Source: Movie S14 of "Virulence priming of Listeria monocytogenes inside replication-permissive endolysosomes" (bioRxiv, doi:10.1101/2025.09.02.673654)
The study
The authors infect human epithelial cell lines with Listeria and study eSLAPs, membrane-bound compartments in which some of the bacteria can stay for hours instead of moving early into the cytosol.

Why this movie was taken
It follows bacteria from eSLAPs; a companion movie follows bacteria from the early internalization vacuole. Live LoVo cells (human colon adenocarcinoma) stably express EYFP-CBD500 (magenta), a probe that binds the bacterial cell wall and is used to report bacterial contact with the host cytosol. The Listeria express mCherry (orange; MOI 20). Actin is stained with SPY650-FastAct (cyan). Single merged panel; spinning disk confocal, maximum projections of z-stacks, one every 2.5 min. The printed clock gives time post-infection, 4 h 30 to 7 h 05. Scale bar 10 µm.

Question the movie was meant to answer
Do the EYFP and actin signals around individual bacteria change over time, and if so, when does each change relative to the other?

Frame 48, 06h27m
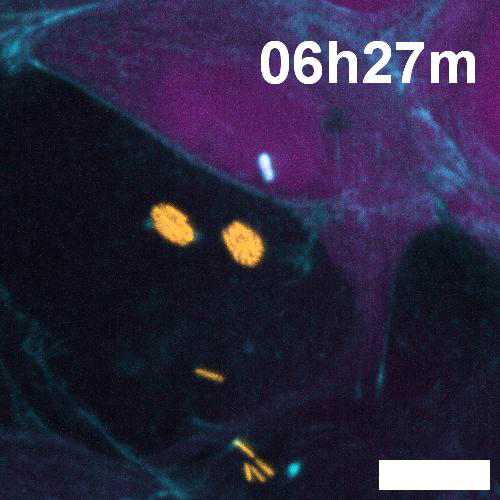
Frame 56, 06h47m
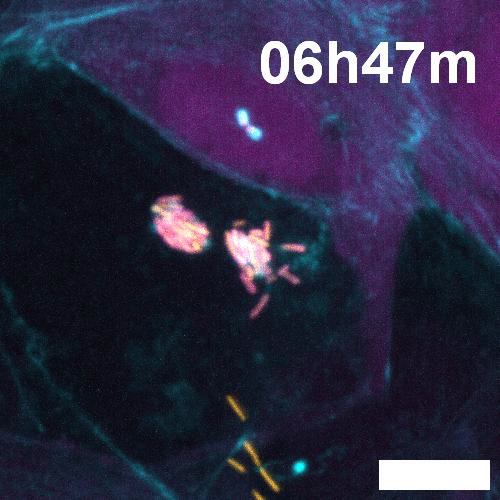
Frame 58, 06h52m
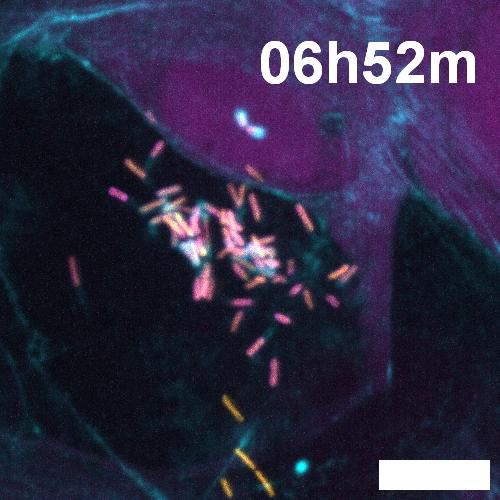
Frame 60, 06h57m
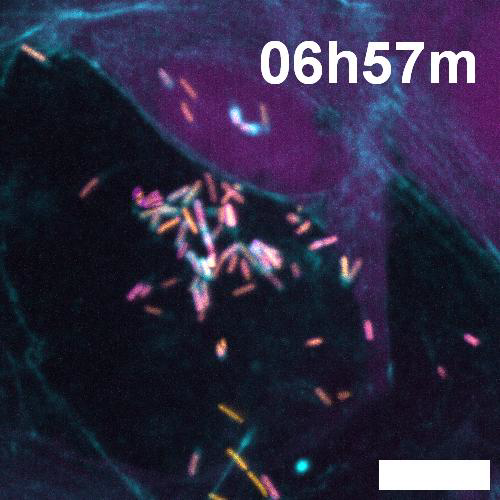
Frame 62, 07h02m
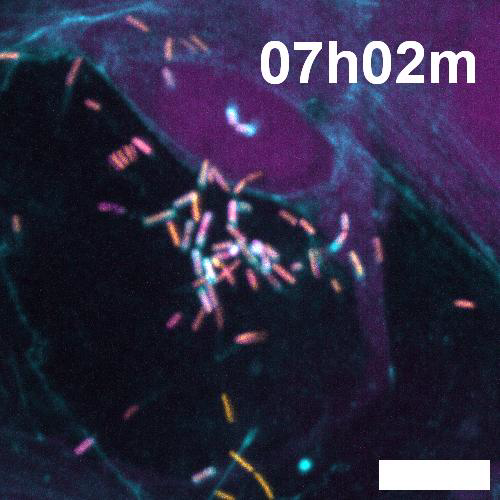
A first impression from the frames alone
Two separate eSLAPs in one host cell breach within about one frame of each other after more than two hours of stable confinement. Seen: both groups lack an EYFP-CBD500 rim at 6h42. The border-side group is covered at 6h45 and the farther one at 6h47. Their centres are about 7 µm apart and no bacterium is seen linking them beforehand. Independent random ruptures would rarely fall this close after such a wait. Inference: the host could have changed state (ion flux, loss of membrane repair or trafficking, mechanical event), released listeriolysin O or phospholipases could have hit the second compartment from its cytosolic side, the compartments could be connected, or both could have reached the same size limit. Coincidence remains possible with one pair.

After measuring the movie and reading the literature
Two Listeria vacuoles burst together in one cell
After more than two hours of quiet growth, two separate vacuoles full of Listeria about 7 micrometres apart, in what looks like one host cell, burst within 5 minutes of each other; across six movies of the study this near-simultaneous bursting was seen in 3 of 8 neighbouring pairs, while the other 5 burst at least about 14 minutes to nearly four hours apart, and the cause is untested.

What was not tested comes first. No movie here carries a calcium, pH or PlcB reporter, and the authors' full set of eSLAPs is not available, so the cause of any coupling cannot be decided, and same-cell identity is inferred.

What is seen is clear. Listeria that stay in eSLAPs grow in a closed compartment until its membrane fails. Two such compartments sit 7.1 µm apart in what appears to be one LoVo cell and show no step in the cytosolic wall probe for over two hours. At 6h45 the one nearer the border is covered, an 85-SD step, while the other is near baseline; at 6h47 the second is covered and bacteria are leaving the first. The gap is below 5 min. No drift or shift in host background accompanies it, and no actin border is seen between them.

Over six movies, 3 of 8 pairs broke within 7 min: this one, S1 (both intact at 5h29, dispersed at 5h36) and the two large groups of S7 (intact at 6h04; at 6h11 one dispersed, one flooded with galectin-3). Five of 8 did not. In S8 a vacuole 3.5 µm from a galectin-8-flooded neighbour lasted about 3 h 50; S4's lag is 35 min, S9's at least 14 min, and S7's third group broke about 55 min before both others. A pooled hazard puts 3 of 8 at about P 0.01 and shuffling gives 0.009, but mixed cell lines, few cells and author-chosen movies push these figures down, and a 14-min window gives only 0.04. Chance stays a serious rival.

As to cause, release from the first rupture is not sufficient, since close neighbours survived earlier, smaller ruptures; a large late dose is not excluded. A size limit fails: rupture areas run from about 2 to 17 µm2. Matched growth fits the main pair and S1, but S8's equal pair broke far apart and S7's unequal pair together. My best guess, matched state reaching the PlcB-dependent point the paper describes, is therefore weak.

The paper prints the event without remark in the passages read: Fig 6C shows these frames, and Figs 2A and S1B the other two pairs. The nearest paper opened, PMC7580998, shows a vacuole staying closed while another in the same cell broke. What is left as new is the near-simultaneous rupture itself, in a minority of pairs. The deciding test is within-cell rupture intervals in the 35 eSLAPs imaged for Fig 6B, matched for size and start time, against intervals between cells.

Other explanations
(1) Coincidence plus authors' choice of display movies, about 32%. Pooled hazard 0.0091 per min (13 ruptures, 1430 group-min) gives P 0.062 that a survivor breaks within 7 min and 0.044 within 5 min. For 3 or more of 8 pairs this gives about 0.01 (hand arithmetic from that p; a check printed 0.007 for 7 chances, but the right count is 8). Shuffling times between cells gives 0.009, but that is biased towards significance: it mixes cell lines and start times, which alone make times within a movie alike. With a window of 14 min and 7 chances P is only 0.04. Brackets were read by eye and S7's pairs are not independent. (2) Shared host trigger (ion, pH, repair capacity), about 18%. For: pairs 7-12 µm apart break together with no visible link. Against: 5 of 8 pairs are asynchronous, and no host-wide change is visible in the main movie, though no ion or pH reporter was present. (3) The first rupture releases LLO/PlcB or bacteria that break the second, about 9%. For: B before A, with bacteria already leaving B when A is labelled. Against it as sufficient: in S8 a vacuole 3.5 µm from a galectin-8-flooded neighbour lasted about 3 h 50, in S4 one 7 µm away lasted 35 min, and in S7 two large vacuoles outlasted a ruptured third. Those earlier ruptures were of smaller groups, so a dose effect is not excluded. (4) Connected compartments, about 2%: no bridge seen; labelling one frame apart. (5) Imaging artefact, about 1%: separate channels in Fig 6C show the same event.

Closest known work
Nearest, opened in passages: PMC7580998 (2020 eSLAP paper). Same: LoVo eSLAPs whose bacteria stay free of YFP-CBD until rupture. Its S11A Fig sets a ruptured vacuole beside a control vacuole in the same cell that did not rupture, i.e. asynchrony, so it speaks against coupling as a rule. What is left as new: the near-simultaneous rupture of two separate eSLAPs, on which I found no passage. Abstracts only, not opened: PMC4868309 and PMC7485983, Shigella escape aided by macropinosomes, not paired bacterial vacuoles; PMC7416114, sphingomyelin exposure before vacuole breakage, no pair timing in the abstract; PMC9113570, Toxoplasma vacuole acidification before egress, no pair timing in the abstract.

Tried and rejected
Universal size limit: rejected, rupture areas about 2 to 17 µm2. Matched size as the rule: not upheld, S8 (equal, asynchronous) and S7 (unequal, synchronous) go against it. Toxin release as a sufficient cause: rejected by S8, S4 and S7's third group. Host-wide jump or drift at frames 54-57: none found. Actin border between the groups: none, while the same profile found the known border. Early EYFP: only 2-3 SD drifts, neither accepted nor excluded. My first count of seven chances was wrong; eight is right, and it weakens P to about 0.01. Not run: matched within-cell against between-cell intervals (needs the authors' full set), calcium/pH imaging, mixed-strain infections, and time steps finer than 2.5 min. S9 was read by eye because of LC3 clutter; the S7 left-group areas are noisy in frames 1-9. S3, S5, S6 and S10-S13 were not opened.

